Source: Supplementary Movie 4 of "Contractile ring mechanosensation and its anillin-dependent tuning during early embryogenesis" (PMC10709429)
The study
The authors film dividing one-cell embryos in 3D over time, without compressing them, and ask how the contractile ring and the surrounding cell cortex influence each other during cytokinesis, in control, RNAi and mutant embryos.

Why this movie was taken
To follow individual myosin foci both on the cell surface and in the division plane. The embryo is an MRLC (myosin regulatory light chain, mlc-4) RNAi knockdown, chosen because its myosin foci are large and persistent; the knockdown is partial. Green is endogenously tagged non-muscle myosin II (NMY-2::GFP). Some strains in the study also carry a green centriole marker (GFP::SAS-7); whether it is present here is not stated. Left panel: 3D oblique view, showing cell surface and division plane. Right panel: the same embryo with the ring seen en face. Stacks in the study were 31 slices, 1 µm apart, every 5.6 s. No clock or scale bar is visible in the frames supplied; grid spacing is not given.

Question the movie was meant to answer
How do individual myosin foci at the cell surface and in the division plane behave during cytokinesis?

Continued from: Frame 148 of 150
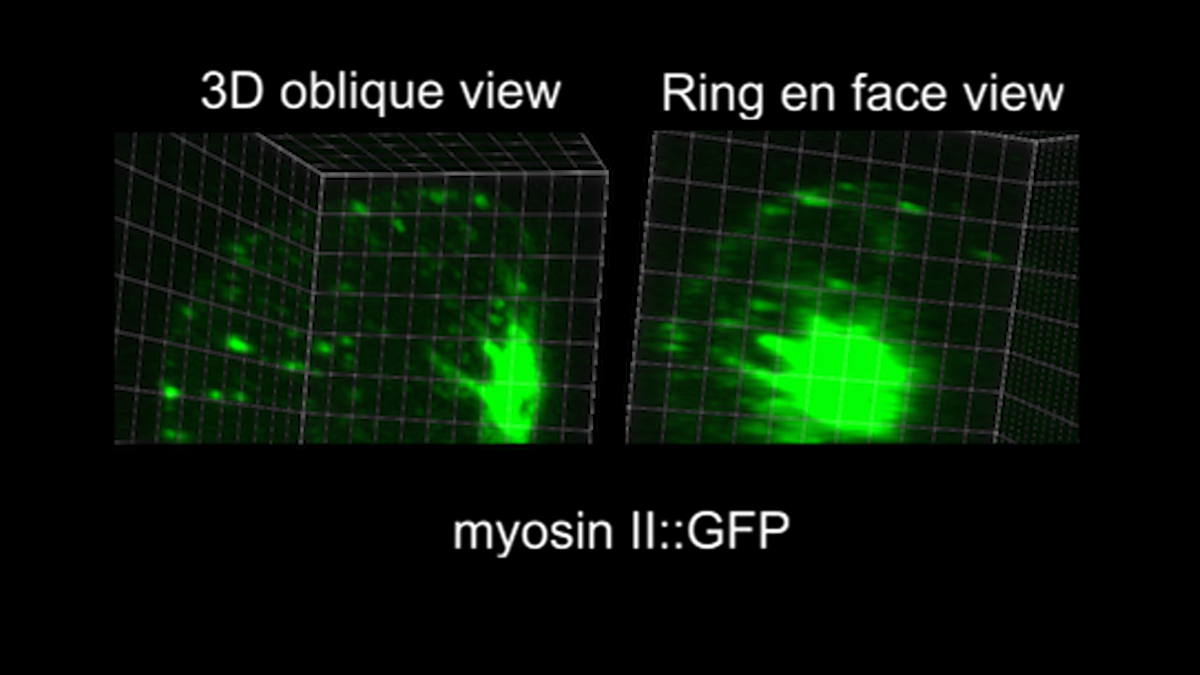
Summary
NMY-2 pulls on actin in an equatorial ring continuous with the surrounding cortex, so closure both deepens the furrow and draws cortex in. The movie shows 45 successive stacks; if these are 5.6 s apart it spans at least four minutes, and an oversized step just before frame 31 suggests a stack or more is missing. At frame 1, a fine-grained NMY-2 band encircles a barely furrowed equator and large foci stud the cortex on one side, probably the anterior. By frame 31, the band has compacted into a rim that leads on its upper arc, with faint, streaky NMY-2 behind it. Through frames 41–75, the rim thickens and surface foci begin turning over the furrow shoulder. By frame 95 the opening is a small, nearly round hole, and neighbouring foci have become radial streaks attached to a broad NMY-2 mass. The visible inner edge slows gradually, from about frame 41, to roughly a quarter of its speed by frames 95–135. By frame 148 the opening is unresolved, while weak, patchy cortical flow continues. Abscission is not shown.

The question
The movie answers partly. Surface foci persist individually and flow toward the ring, those near the pole moving least for most of closure, so the surface cortex stretches, mainly toward the pole. This fits earlier work in which polar cortex expands while the cortex between pole and ring flows without expanding (PMC6063732). Some foci pass over the furrow shoulder and then travel inward along the division plane. The best-tracked one first lags behind the ring's inner edge (to frame 41, its gap roughly tripling), then matches it (41–75), then gains on it (75–115); a second, farther out, follows the same sequence later. Cortex behind the ring is thus first extended, then carried along, then shortened. A few foci join the ring's outer side: one is drawn into the mass by frame 95, and the large near-side focus becomes a spur by 135. Flow and sequence are clear. Incorporation is likely but unproven, because saturation and overlap hide fusion. This is one partially depleted embryo, with only part of the ring initially in view.

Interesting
1. The leading side changes: upper arc (frame 31), near side (75), then lower segment and far arm (115). Controls also reverse their closing direction in the second half of cytokinesis (PMC6063732), and the paper's control movie shows it, so the reversal is not special to the depletion. Its cause is open: flow around the ring from leading to lagging edge, compressing cortex there, has been reported (PMC12013513) and might feed the late side. Tracking foci around the whole ring, in controls and in anillin- or septin-depleted embryos, would test it.

2. The ring becomes a broad NMY-2 mass rather than staying a thin rim (31–148). The control movie also thickens, into a crescent on the leading side that ends as a compact disc, so broadening is not itself a depletion effect; compression-driven inflow (PMC6063732) could cause both. The ragged, spurred outer edge seems clearer here, perhaps because foci are larger and longer-lived. Unsaturated quantification and photobleaching, compared with controls, would separate delivery from turnover.

3. Radial NMY-2 streaks run from the ring's outer edge, one lengthening at frame 148. They may be cortex aligned by tension; confidence is low, since axial blur elongates spots en face, though the streak that lengthens in the oblique view is harder to explain that way. Imaging F-actin at higher axial resolution and laser-cutting across streaks, to measure recoil, would test this.

